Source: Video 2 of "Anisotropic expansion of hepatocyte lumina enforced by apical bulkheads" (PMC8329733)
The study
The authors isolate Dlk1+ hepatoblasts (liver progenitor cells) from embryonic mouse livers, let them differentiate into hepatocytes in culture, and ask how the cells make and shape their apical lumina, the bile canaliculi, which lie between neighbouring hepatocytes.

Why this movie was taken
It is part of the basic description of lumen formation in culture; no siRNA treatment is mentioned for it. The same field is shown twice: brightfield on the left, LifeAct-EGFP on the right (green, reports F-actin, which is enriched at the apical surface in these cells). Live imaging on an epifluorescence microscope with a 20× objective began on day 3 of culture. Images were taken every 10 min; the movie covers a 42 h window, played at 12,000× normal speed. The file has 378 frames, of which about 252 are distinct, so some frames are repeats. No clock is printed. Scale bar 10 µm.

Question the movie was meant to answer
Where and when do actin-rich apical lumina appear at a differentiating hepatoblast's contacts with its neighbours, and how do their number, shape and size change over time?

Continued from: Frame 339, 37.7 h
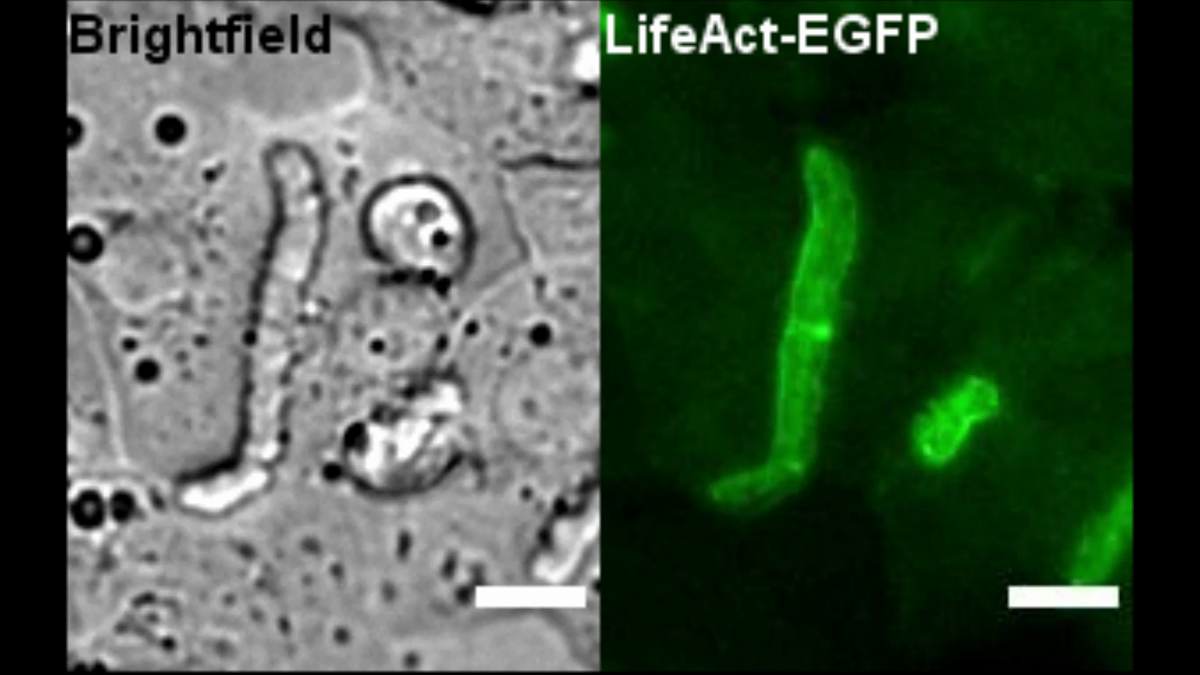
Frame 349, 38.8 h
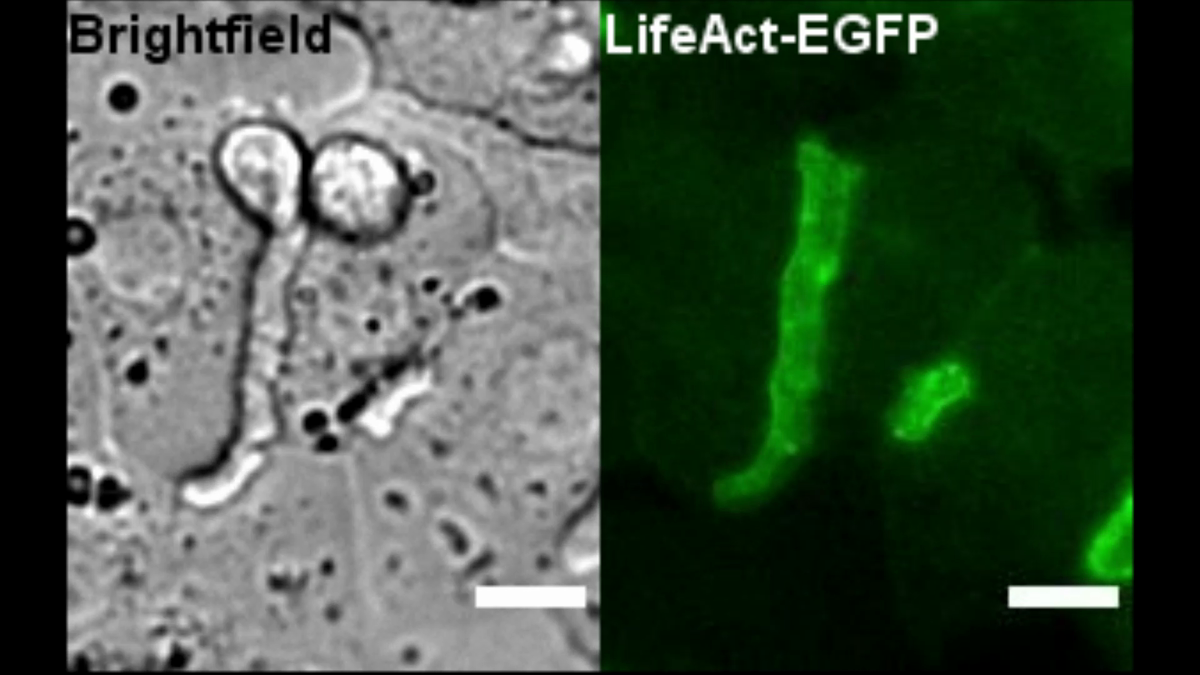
The middle hepatoblast's apical wall yields along much of the long lumen at once, then recovers. The actin bar across the shaft persists at 37.9 h and is gone by 38.0 h, just as a row of actin-rich knobs faces this cell over the lower half, matched by beads in brightfield. A lost apical link might have freed the wall to bulge, though one coincidence cannot show that. By 38.2 h the knobs have shrunk to fine serrations, and a broader mid-shaft bulge at 38.4 h has flattened by 38.8 h, when the upper end flares into a corner. The opposite wall stays smoother throughout. The side channel stops lengthening, and its junction with the shaft curves more gently.

The central lumen stays compact during the knob burst. It then briefly turns lobed at 38.3 h, with small actin specks just off its wall on the middle hepatoblast's side, and is compact again by 38.4 h, so this cell also yields there but not at the same moment. Once the daughter cell above it leaves, brightfield confirms its narrow refractile space. Both daughters now sit near the long lumen's top; actin there does not balloon, so their round outlines are not lumen swelling.

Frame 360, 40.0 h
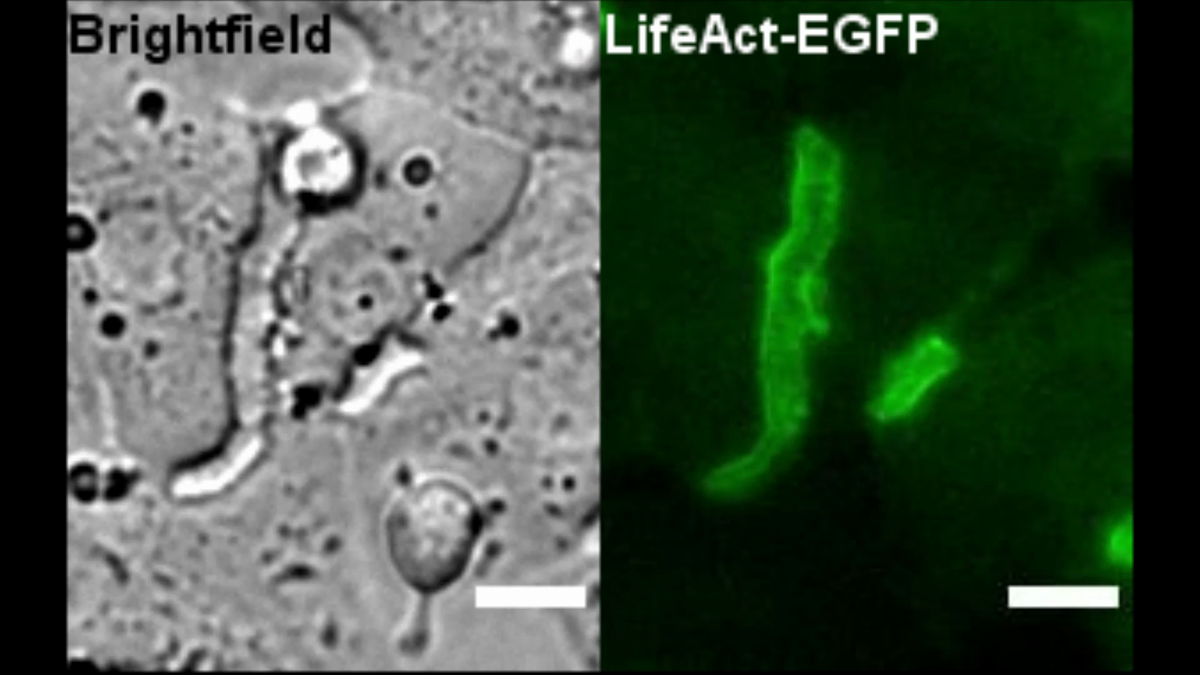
The middle hepatoblast's apical wall is yielding again, and one bulge now forms a larger, more structured outgrowth. The long lumen's flared upper corner is gone by 39.0 h. Actin-rich knobs then appear mid-shaft on this cell's side at 39.2 h and lower down by 39.4 h. By 39.8 h one mid-shaft projection stands clear of the wall, and by 40.0 h actin outlines a curled hook about 5 µm long, next to beads and an oval outline in brightfield. It probably began as a herniation at a cortical weak point. Whether it retracts, pinches off or becomes a side branch is not yet decided.

The opposite wall stays smooth but bends sharply at its upper third, so the whole tube is being redrawn, perhaps by shifting contact tension. The side channel persists.

The central lumen again does not join in: it loses its lobes and straightens to about 10 µm, in line with a faint actin border. From 39.7 h a thin reporter-dark gap opens along that border above it, so another unlabelled process is probably pushing between the neighbours. The wandering daughter cells briefly uncover the long lumen's upper end at 39.4 h, showing a closed, crossbarred tube; one later trails a tail, supporting motility.

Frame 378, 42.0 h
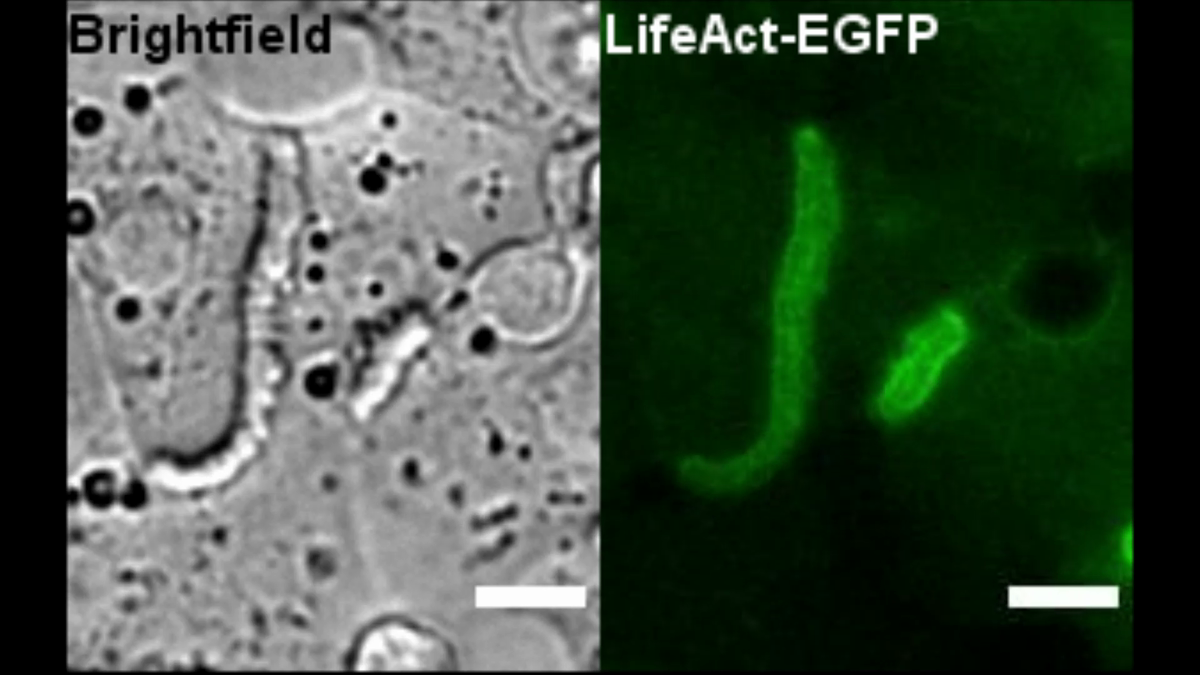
The middle hepatoblast's apical wall again yields and recovers, leaving the long lumen as a smooth J-shaped canaliculus. The curled outgrowth collapses to the wall by 40.3 h without becoming a visible side branch, favouring retraction. New actin-rich knobs face this cell at 40.7, 41.0 and 41.7 h; by 42.0 h the actin outline is smooth and narrower, about 3-4 µm. The upper bend straightens and the side channel curves gently into the shaft, reaching about 10 µm. Probably cortical contraction and contact tension reshape the tube together, perhaps with some fluid loss.

The central lumen turns lobed at 41.7 h, then recovers to a bright tube about 11 µm long. This overlaps one burst of knobs, but other bursts pass without it, so chance is enough to explain it.

The reporter-dark gap stays wedged in the contact above the central lumen. It spreads into a broad, flat cell by 41.4-41.7 h, then draws in to a round body about 8 µm across with a faint actin rim by 41.8 h. Both wandering daughters were still on top of the sheet when the gap was already there, so this is probably a different cell moving between neighbours. Both lumina persist: after early turnover, this field has mainly elongated and remodelled established lumina.

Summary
Differentiating hepatoblasts make apical pockets, mostly within contacts with their neighbours, then probably balance fluid pressure against an actin cortex, contact tension and links across the lumen. Early sites were unstable. One lower-left actin focus opened by 0.3 h, collapsed and refilled by 1.0 h, while its companion faded. Another lumen, formed by 5.3 h with no border seen across it, broke into small spheres at 9.0 h and vanished. The central lumen came from a focus that first lay inside one cell's outline, reached the contact by about 3.5 h, hollowed at 8.9-10.0 h and became a tube by 12.7 h. The hepatoblast between the two surviving lumina thus gained separate apical surfaces with different neighbours, as hepatocytes do in liver.

Growth then dominated at the lower-left lumen, though not steadily: about 12 µm at 10.0 h, 8 µm at 15.4 h, 14 µm at 18.4 h, 23 µm at 24.7 h and 31 µm along its curve at 31.1 h. From 32.6 h its foot turned a corner, and by 42.0 h it was a smooth J-shaped tube about 40 µm along its curve and 3-4 µm wide. The central lumen repeatedly bent, became lobed and straightened, ending near 11 µm. Both survived unlabelled cells pushing between their neighbours, one of which passed the central lumen at 16.0 h. A cell that left the sheet later divided above it.

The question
Partly answered. Lumina arose as local actin foci, not along whole borders, and opened within hours (0.3-5.3 h, 8.9-10.0 h). Number changed early through gain and loss; two lumina then persisted in the central field, while others entered at its edges. No clear fusion or stable division occurred. Shape went from compact rings to tubes (10.0-12.7 h, 18.4-27.3 h). The long lumen's projected area roughly tripled between 15.4 and 21 h, from about 35 to 105 µm²; it then fluctuated between about 90 and 160 µm² while length doubled, so later elongation was largely narrowing and redrawing. Initiation is less certain because imaging began on day 3, with foci already present. One field, no apical or junctional marker and a single focal plane limit claims about apical identity, volume and general timing.

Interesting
1. Bars cross both lumina at many times, notably 14.5-15.4 and 30.4 h. In the long lumen, dark bars about 2.5 µm apart coincide with actin maxima, as expected of apical bulkheads. In other hepatocyte cultures, cutting bulkheads with a laser lets the canaliculus widen locally at once (PMC9930133). A Rab35-silenced lumen from the same study has no visible bars and grows round. Fairly sure; folds could look alike. A tight-junction marker in this culture would show whether each bar joins both cells, and counting bars before each widening or narrowing would test whether they set width.

2. The long lumen's wall bulges repeatedly toward the middle hepatoblast, usually recovering within 10-20 min (27.4-27.6, 33.1-33.4, 36.8-37.0 h). The opposite wall stays smoother, and the same cell's other lumen does not bulge in step, so the weakness looks local to that stretch of cortex. Raised canalicular pressure causes similar blebs into the cytoplasm elsewhere (PMC9930133). The asymmetry is clear, its cause uncertain. Faster imaging with myosin and membrane reporters, plus mild myosin inhibition or draining the lumen, would separate contractility from pressure.

3. The long lumen grows a side channel beneath the left-hand cell, with a faint actin rim on its far side (32.6-42.0 h). It may be recruiting a third cell, an early step toward a network. Moderately sure; ZO-1 and apical-transporter staining with mosaic cell labels would test this.

